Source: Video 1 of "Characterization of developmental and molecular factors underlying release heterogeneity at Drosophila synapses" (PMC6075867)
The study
The authors image calcium on the muscle side of the Drosophila larval neuromuscular junction, where a motor neuron contacts a body-wall muscle through many release sites (active zones), to detect transmitter release optically at individual sites.

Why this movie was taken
It is the basic example of the imaging method. It shows muscle 4 in a dissected early third-instar larva, in saline with 1.3 mM calcium and 20 mM magnesium. The cut motor nerve is stimulated at 0.3 Hz (one pulse about every 3 s); release without a stimulus can also be recorded. Green: membrane-tethered (myristoylated) GCaMP6s expressed in muscle, brighter when calcium enters through opened glutamate receptors. Red: GluRIIA-RFP, a tagged glutamate receptor subunit marking the postsynaptic density opposite each active zone. Single panel, two-colour overlay. The methods state that a red 3D stack was taken first and flattened, then one focal plane was filmed at 7 to 8 Hz; whether the red here is that still image is not stated. No clock or stimulus marker is visible in the frames supplied; playback speed is not stated. Scale bar 5 µm.

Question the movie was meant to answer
When and where does the postsynaptic calcium signal change, and how do any changes relate in position to the red-labelled receptor sites?

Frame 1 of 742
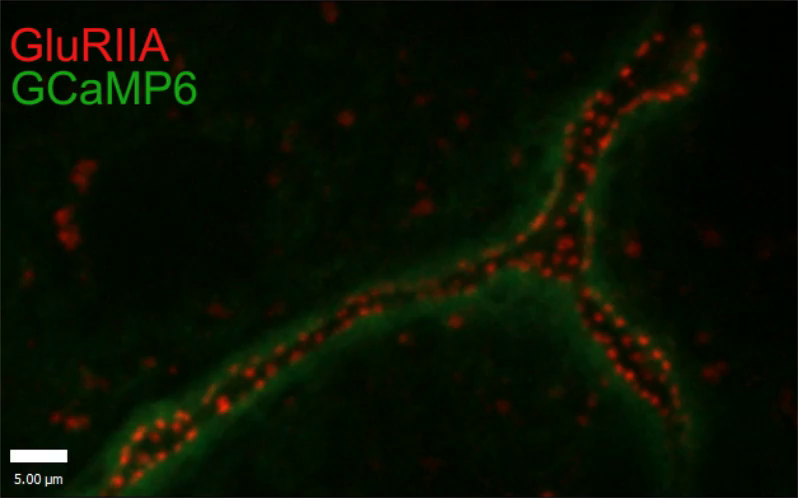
The motor axon's terminal branches over the muscle as a chain of boutons, each holding many active zones that face their own patch of glutamate receptors. In this synapse, an action potential opens presynaptic calcium channels, and an active zone may or may not fuse a vesicle. Released glutamate opens the receptors opposite, and the calcium entering the muscle there should brighten the tethered GCaMP6s. That lets the experiment ask which sites release, and how often, under single shocks or spontaneously. The high magnesium probably keeps release sparse by opposing presynaptic calcium entry, which should help keep neighbouring events separable.

GluRIIA-RFP resolves these sites as discrete puncta, many under a micron across, lining both edges of the branches and crowding the branch point. GCaMP6s forms a soft sleeve around a darker core, as expected if the sensor sits in the folded muscle membrane (the subsynaptic reticulum) wrapping a nerve terminal that does not express it. Scattered receptor-channel spots off the arbor lack such a sleeve and are probably not synapses; they could be intracellular receptor or autofluorescence.

The muscle looks close to rest: the sleeve is dim and diffuse, with no bright flash at any punctum. One frame cannot tell whether this glow is the true baseline or still holds a fading response, and it cannot rule out weak events.

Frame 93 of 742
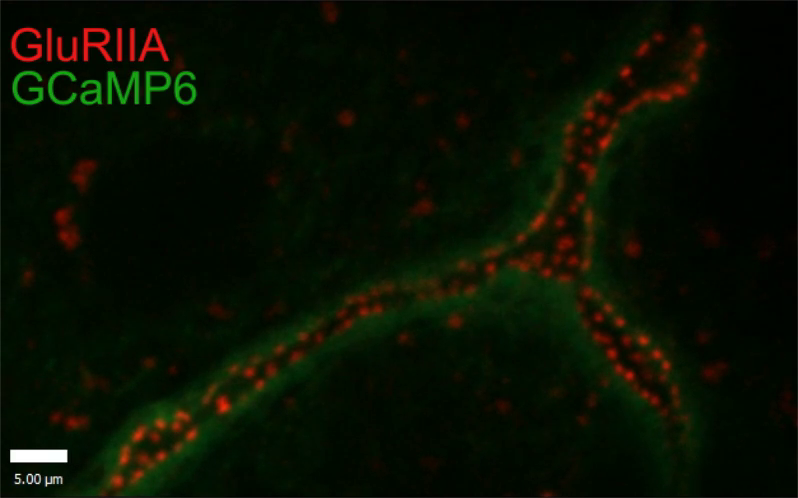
The muscle shows a few separate local calcium signals in this interval, most likely postsynaptic receptors answering vesicles that fused spontaneously at single active zones. The strongest appears in the distal bouton, at the far end of the long branch. GCaMP6s there jumps between frames 33 and 35, swells to a round spot about 2 µm across by 39, and is nearly gone by 53. It centres close to one bright receptor punctum but covers its neighbours, so the source site is likely rather than certain. Two weaker spots, about 1 µm wide, follow: one among the crowded puncta of the branch point at frame 57, and one on the long branch at 69, roughly 0.6 µm from a dim punctum.

During the large flash the rest of the sleeve does not brighten at all, which argues against muscle-wide calcium entry, a focus shift or a nerve shock acting on many sites. In other work on this synapse, single spontaneous fusions give similar signals that decay within 200–300 ms [PMC9846329].

The first 15 frames also show dim patches fading together on all three branches. This is probably the tail of a response to a shock given just before the movie starts. By frame 93 the muscle is at rest.

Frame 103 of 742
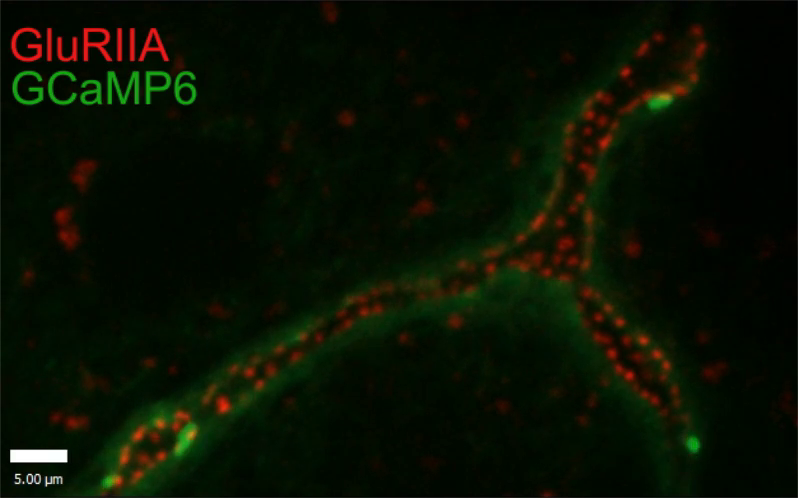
The motor nerve terminal has most likely just fired an action potential, and a subset of its active zones released glutamate together. Between frames 93 and 95, GCaMP6s rises at roughly a dozen separate places on all three branches. Independent spontaneous fusions would rarely coincide like this, so the lone flashes before frame 93 look more likely spontaneous by contrast.

Most receptor puncta stay silent, including those at the branch point, so release is still probabilistic from site to site. Several responses are round spots about 1 µm wide at or beside single puncta. The larger patches, in the distal bouton and upper branch, span several puncta and may combine neighbouring releases or calcium spreading from one.

The signal rises within two frames and falls more slowly: dim spots vanish by frame 103, while the strongest persist, shrunken. Receptor currents here last only milliseconds, so this tail probably reflects calcium clearance and slow GCaMP6s unbinding, not continued release.

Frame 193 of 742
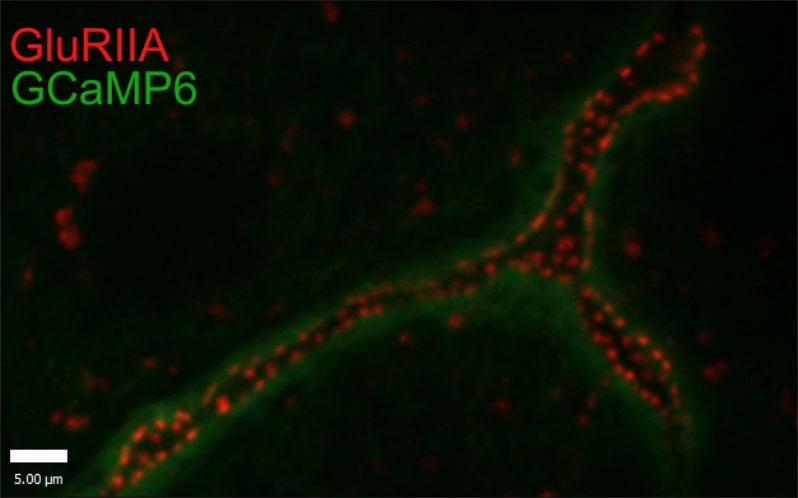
The muscle clears the calcium from the synchronous release, then takes up calcium once more at a single place. The strongest signals at frame 103, at the tips of the upper and lower branches and in the distal bouton, are gone from GCaMP6s by frame 118. They fade within about 23 frames of onset, probably as calcium diffuses away, is pumped out or is buffered, and the sensor unbinds it.

At frame 139 a strong spot about 1.2 µm wide appears near the upper tip, about 0.6 µm from a GluRIIA punctum, and it is gone by about 151. It comes some 44 frames after the volley with the rest of the sleeve unchanged, so one vesicle has most likely fused spontaneously. The spot lies within a micron of the patch that answered the volley, so the same site, or a close neighbour, may release in both modes. A much fainter brightening follows around 177–185 on the muscle side of the lower branch. By frame 193 the muscle is at rest.

The calcium image changes only about every four movie frames. At 7–8 Hz recording, a 0.3 Hz shock would then return about every 90–100 movie frames, so the lack of a second volley so far is not failed release.

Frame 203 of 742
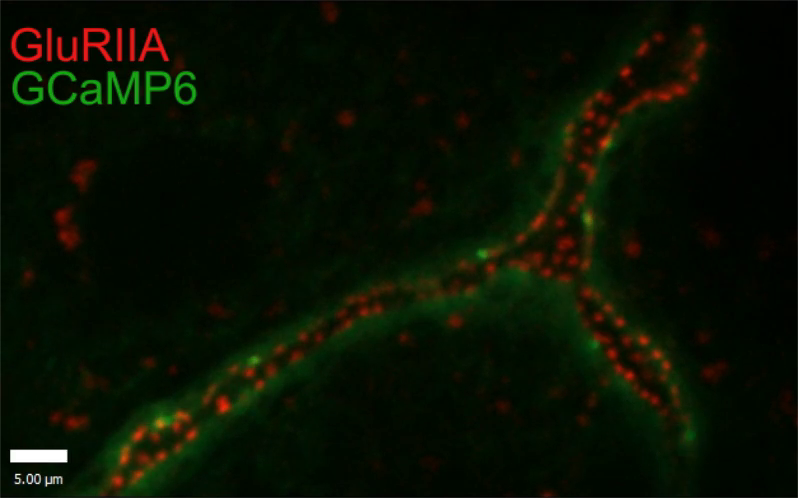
The motor terminal has most likely fired a second action potential, again releasing glutamate at only a minority of active zones. GCaMP6s jumps between frames 193 and 195 at about 16 places, roughly 100 frames after the first synchronous response. That spacing fits consecutive shocks at 0.3 Hz, given that each recorded frame is shown about four times. The interval from frame 118 to 193, with only lone events, was then the wait between shocks.

The distal bouton and lower-branch tip respond again, but the upper tip, strong last time, stays silent. This suggests release varies from shock to shock, with some regions perhaps more reliable. Most calcium spots sit at or just muscle-side of receptor puncta along the terminal's edges, while a streak on the upper branch spans several sites. By frame 203 only faint remnants persist at the strongest sites, so the muscle is again clearing calcium locally, without visible spread along the arbor.

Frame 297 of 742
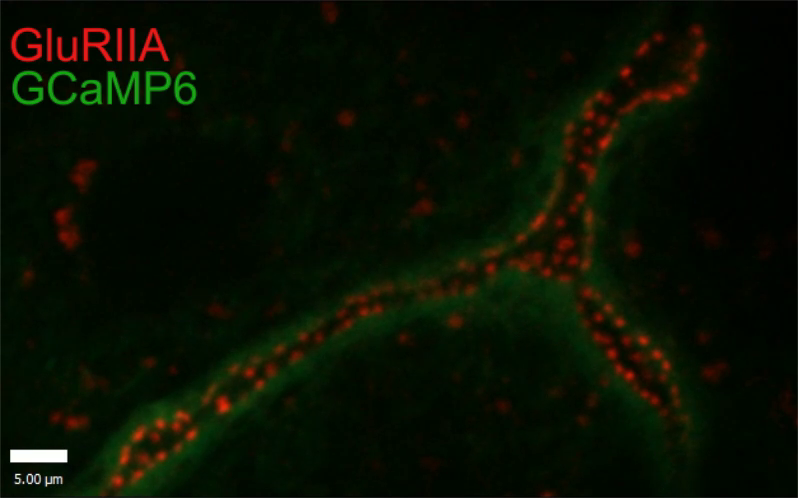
The muscle has again cleared the calcium from the volley and sits near rest between shocks. The remnants at frame 203, beside the branch point, in the distal bouton and at the lower-branch tip, have almost gone by frame 219. A faint trace may linger on the upper branch until then, but none remains at 234.

Two weak, brief calcium entries follow. GCaMP6s brightens faintly at frame 237 on the muscle side of puncta along the long branch, and at 255 among the puncta of the lower branch. Each rises within one recorded frame and fades over the next few, while the rest of the sleeve stays still. They are about a tenth as strong as the large volley spots. They are probably single-vesicle fusions that are small or out of focus.

No volley appears through 297, so there is no sign of prolonged release or of calcium being held at a synapse. The quiet supports a shock roughly every 100 frames. The next response would be due around 293–295, yet none is seen at 297. Timing steps from repeated recorded frames may delay its appearance by a few frames, so this is not yet evidence of failed release.

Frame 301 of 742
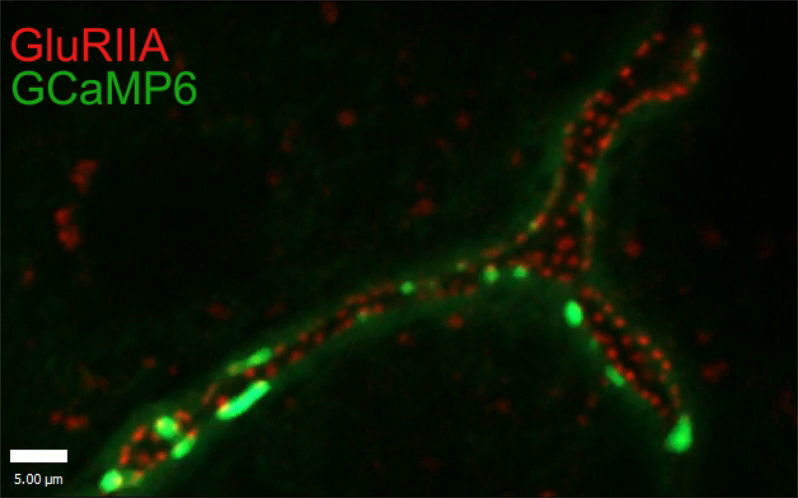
The motor terminal has most likely fired its third action potential, and again only a minority of active zones released glutamate. Between frames 299 and 300, GCaMP6s jumps at about a dozen clear sites, plus a few faint ones. This comes about 105 frames after the second volley, so the silence at 297 was simply the wait before a slightly later response, and the regular pacing favours nerve shocks over chance coincidence.

The distal bouton and lower-branch tip respond for a third time, suggesting they hold more reliable sites, or more of them. The upper branch, which gave strong signals before, is nearly silent, so release still varies between shocks.

Small spots sit at or just muscle-side of receptor puncta. A streak about 4–5 µm long flanks the long branch, already full length when first seen. It may combine neighbouring releases or reflect calcium spreading within the subsynaptic reticulum faster than the sampling. The unchanged signal at 301 probably reflects a repeated recorded frame, not sustained release.

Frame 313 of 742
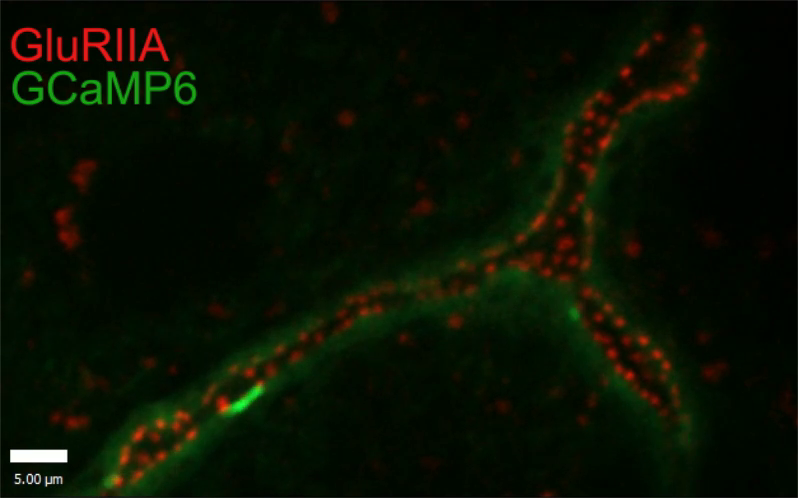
The muscle is clearing the calcium left by the third volley, with no sign of further release: no new GCaMP6s flash appears, and every responding site only dims. The small spots near the branch point fade first, then those in the distal bouton and at the lower-branch tip, leaving faint traces by frame 313.

The streak beside the long branch outlasts them, thinning and shortening slightly where it stands. Calcium therefore does not visibly creep along the sleeve to neighbouring receptor puncta, so any spread that built the streak was over by the time it was first seen. It probably received a larger calcium load, perhaps from several releases, although a saturated sensor or display would also make its early decline look slow.

The dimming comes in steps about four movie frames apart, which supports repeated recorded frames. At 7–8 Hz, 100–105 movie frames would then last about 3–4 s, matching 0.3 Hz stimulation, and most sites recover within about half a second.

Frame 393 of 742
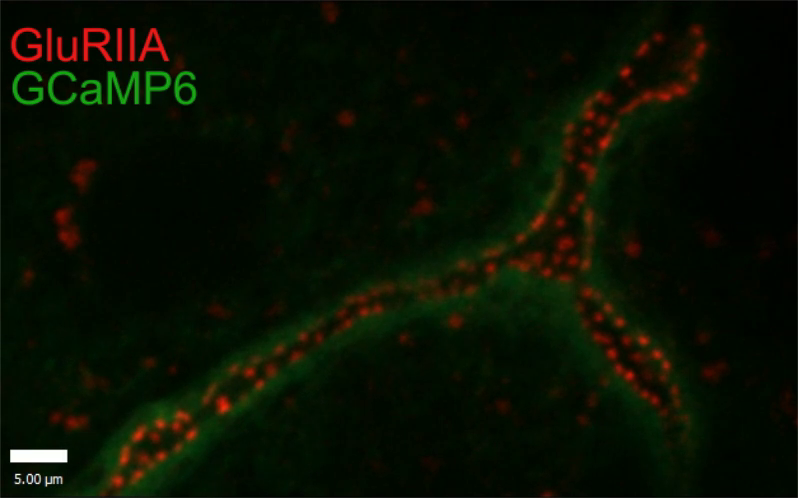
The muscle has finished clearing the third volley's calcium and rests between shocks. Even the long-branch streak, still intense at frame 313, has fallen to about sleeve level by 326, roughly 26 frames after onset. At about four movie frames per recorded one, that is under a second, so its larger load delayed recovery only briefly. A slow early decline followed by this drop fits a signal that began above the sensor or display ceiling.

With the streak gone, a strong GluRIIA punctum appears at one end of its former position and weaker ones toward the other. It therefore bordered several receptor sites, which keeps both multiple releases and spread from one site possible.

No strong flash appears from 326 to 393. The one candidate for spontaneous release is a faint, sub-micron brightening on the upper branch near the branch point, around frames 379–387. The sleeve returns to its earlier dim level, suggesting calcium does not build up across shocks. At the earlier spacing, the fourth response is due around frames 400–405.

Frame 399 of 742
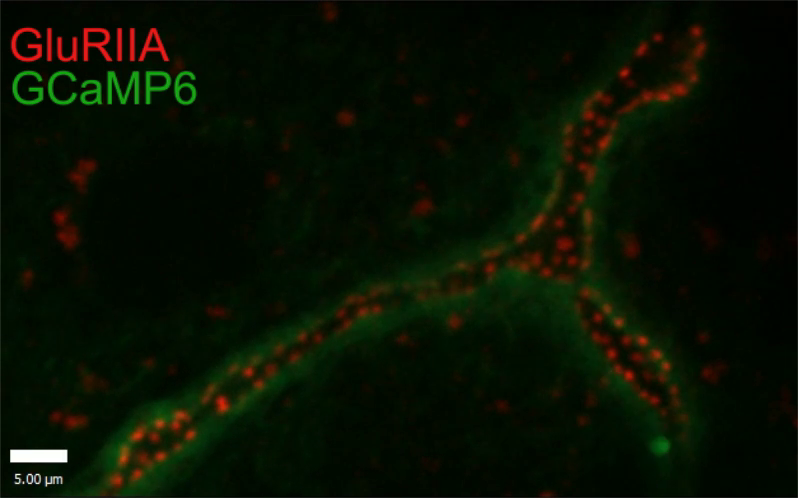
The muscle takes up calcium along all three branches in this interval, so the nerve has most likely fired, although only one place flashes clearly. Between frames 397 and 399 GCaMP6s jumps at the lower-branch tip to a round spot about 1.4 µm across. In the same step, dim patches rise in the distal bouton, along the long and upper branches and on the lower branch. The earlier lone flashes left the rest of the sleeve unchanged, so a single spontaneous fusion is unlikely.

The pattern resembles a volley two or three recorded frames after its peak, when most spots have faded to broad, weak patches. The GluRIIA image also changes at frame 395, becoming about 9% dimmer and shifting slightly after staying fixed until then. Two recordings are therefore probably joined near here, so that the volley's peak is not shown. A very sparse evoked response remains possible, because the step comes about 98 frames after the third volley.

The bright spot sits on the muscle side of the tip, roughly 3 µm from the nearest clear GluRIIA punctum and 2 µm from a very faint one. Its source may be a receptor patch too dim or out of focus to see, or calcium in the surrounding membrane folds.

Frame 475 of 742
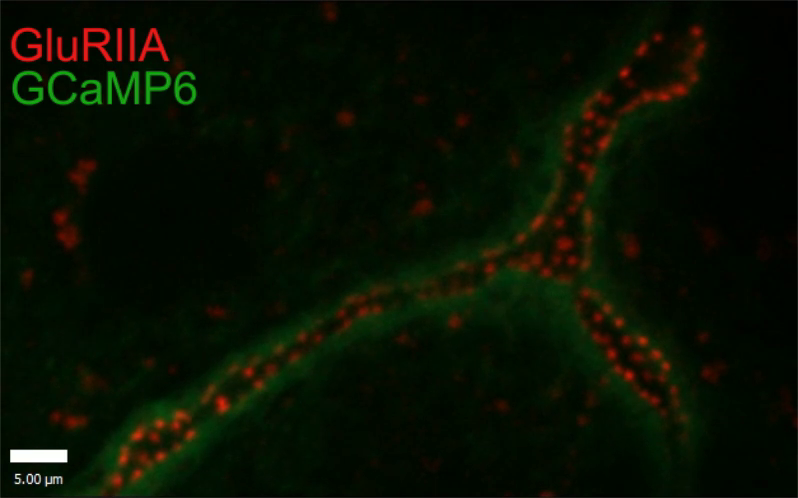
The muscle clears a response that had spread over the whole arbor, then shows a few isolated calcium entries. The lower-tip spot is nearly gone by frame 405, and the dim patches on all three branches fade together until about 417, as after earlier volleys. That shared decay favours evoked release as the source of the tip flash. With a probable join between recordings just before it, the missing full volley is not evidence of failed release.

At frame 409 GCaMP6s brightens in a spot about 0.7 µm wide on the upper branch near the branch point, roughly 1 µm from the nearest GluRIIA punctum, and fades by about 421. Because it falls within the tail, it could be late release or a spontaneous fusion. A fainter brightening follows at 447 on the muscle side of the lower branch's root. At 459 a spot about 0.9 µm wide appears on a GluRIIA punctum of the long branch, with no other site active, and is nearly gone by 467. The last two are probably single vesicles fusing spontaneously, each leaving a confined calcium entry.

The muscle is at rest at 475. If the tail belongs to the shock before, the next volley should come by about frame 500.

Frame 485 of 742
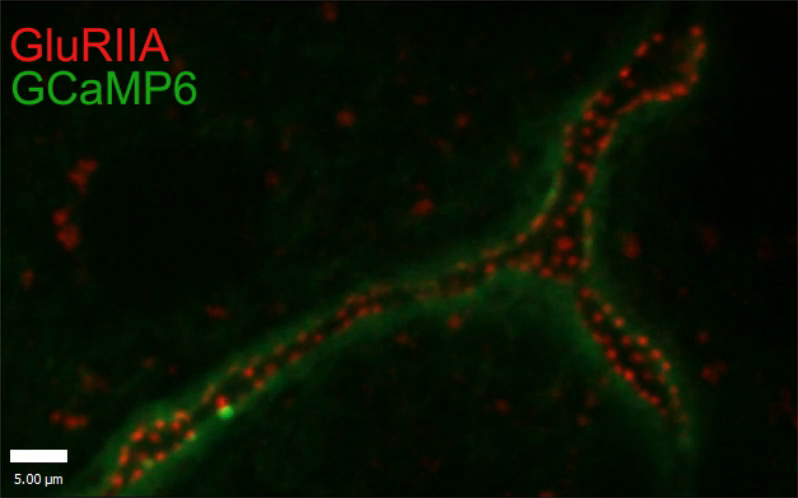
The motor terminal has most likely fired another action potential, releasing glutamate at about 18 places along all three branches: GCaMP6s jumps between frames 475 and 477, while most receptor sites stay silent. The volley comes only about 78 frames after the fading response first seen at 399. That is sooner than the earlier spacing of 100–105, as expected if the fading response belonged to a shock delivered before the recording resumed. The 176 frames since the third volley therefore need not be a real pause in stimulation.

The distal bouton and lower tip respond again, and the upper branch, nearly silent in the third volley, recovers, including its tip.

On the long branch, two large signals joined by a faint bridge resolve by frame 480 into spots beside separate GluRIIA puncta, favouring two nearby releases whose calcium briefly overlapped. Most sites fade by frame 485. The longest-lasting spot shrinks to about 1 µm on the muscle side of an intense punctum, probably after a larger calcium load there.

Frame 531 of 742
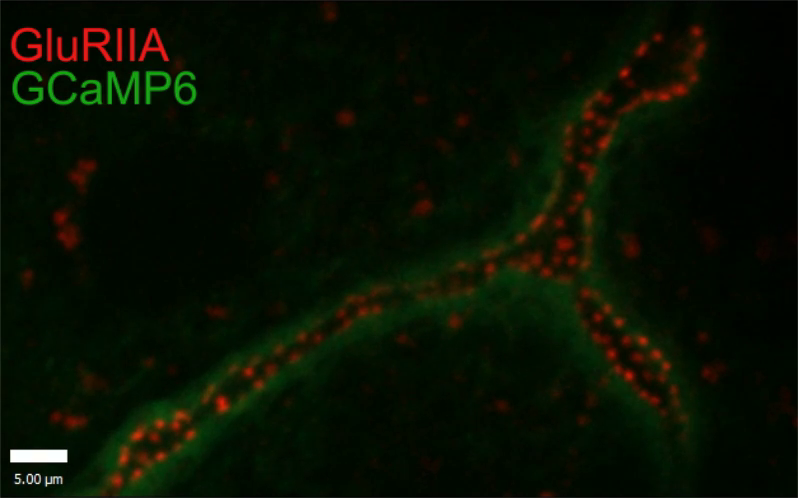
The muscle has cleared the volley's calcium, and a single active zone has probably since released a vesicle spontaneously. The longest-lasting response, muscle-side of the intense GluRIIA punctum on the long branch, is back near sleeve level by frame 493, about 16 frames after onset, so even this larger load cleared quickly.

At frame 511, GCaMP6s jumps in a strong spot about 1 µm wide on the opposite edge of the same branch; it is absent at 509, shrinks to about 0.7 µm by 517 and is almost gone by 523. It appears about 34 frames after the volley with every other site at rest, which argues against a directly evoked response; late release triggered by that shock is possible but less likely. A site within about 0.4 µm of it answered the volley at 477, so one active zone, or close neighbours, may release in both modes.

The spot lies about half a micron from a dim, elongated GluRIIA signal, while the intense punctum about 2.5 µm away stays silent. A weakly labelled site can therefore probably pass a large calcium signal, though its dimness may reflect focus or angle. By 531 the muscle is at rest again.

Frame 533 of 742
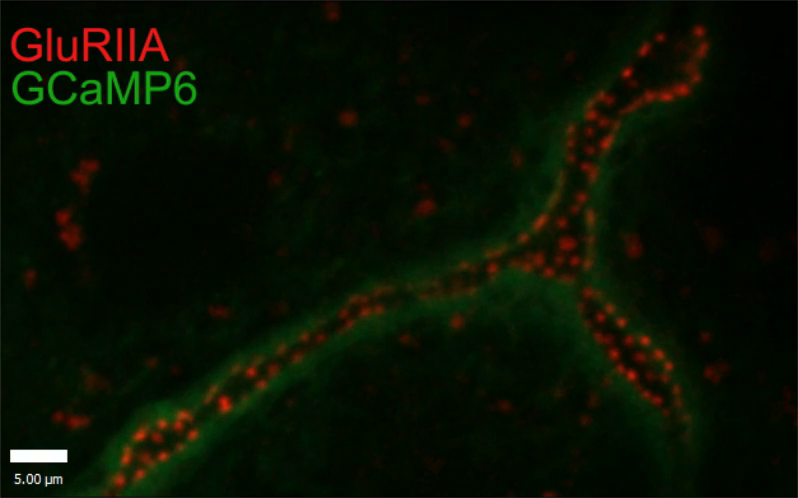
The muscle stays at rest, with no sign of transmitter release: from frame 531 to 533 no GCaMP6s flash appears at any GluRIIA punctum, and the sleeve keeps its dim baseline along all three branches, including the distal bouton and lower-branch tip. The spontaneous-looking event that began at frame 511 has left no lingering calcium on the long branch.

The arbor, its receptor puncta and the off-arbor spots jump together by roughly 0.2 µm in one step. The GluRIIA image has otherwise stayed fixed and unbleached for hundreds of frames, so it is most likely a still reference laid under the calcium recording. A jump shared by both images is then an alignment step, and it cannot report receptor movement, synapse remodelling or a muscle twitch. The puncta and sleeve keep their relative positions, so later flashes can still be matched to the same receptor sites. So short a silence says nothing about release probability.

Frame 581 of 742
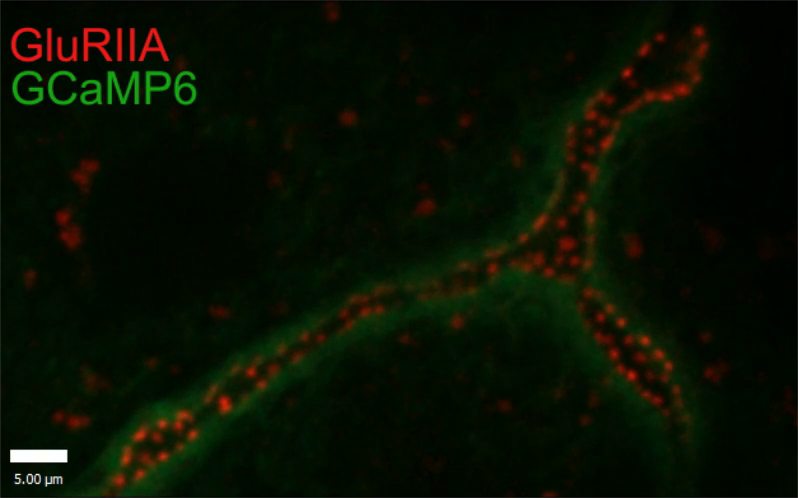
The muscle stays at rest between shocks: no GCaMP6s flash appears at any GluRIIA punctum from frame 533 to 581, and the sleeve keeps its dim baseline along all three branches. The distal bouton and lower-branch tip, which answered all four volleys, are silent too. Even these responsive regions therefore seem to need an action potential to release often, with spontaneous fusion too rare to show here, although a brief, small event could fall between samples.

A whole volley would probably have left traces, so the nerve has most likely not driven one in this interval. About 105 frames have passed since the fourth volley began, near the upper end of the 100–105 frame spacing of the first three. The next response is therefore due about now, but given the irregular gap before the fourth, its absence at 581 is not evidence of failed release. The steady baseline again gives no sign that calcium builds up in the muscle between shocks.

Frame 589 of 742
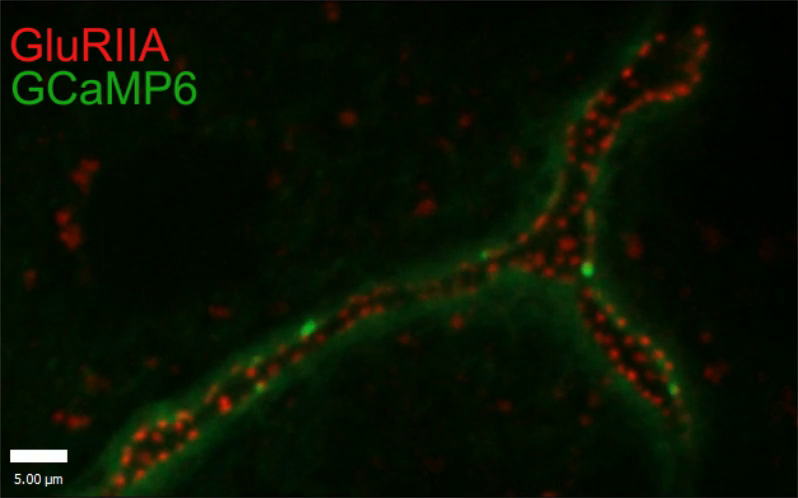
The motor terminal has most likely fired its fifth volley-producing action potential, again drawing release from a minority of active zones. GCaMP6s jumps at about 17–20 places on all three branches between frames 581 and 583, roughly 106 frames after the fourth volley, so the silence at 581 was the wait between shocks. The lower branch responds at several sites along its outer edge and near its tip. The distal bouton, which answered all four earlier volleys, responds again but weakly: small spots at 583 fade almost completely by 585. The region is still reliable, although its response size varies widely.

The strongest long-branch signal, about 2 µm long, overlaps a weak GluRIIA punctum and extends muscle-side. It shrinks toward that punctum as calcium clears.

Most sites fade by frame 589, but one at the root of the lower branch behaves differently. It is barely above baseline when the volley appears at 583, rises sharply at 585 and peaks at 589. At about four movie frames per recorded one, its calcium entry starts roughly one recorded frame, or 0.1 s, after the others. This is probably delayed release triggered by the same shock; a chance spontaneous fusion is possible.

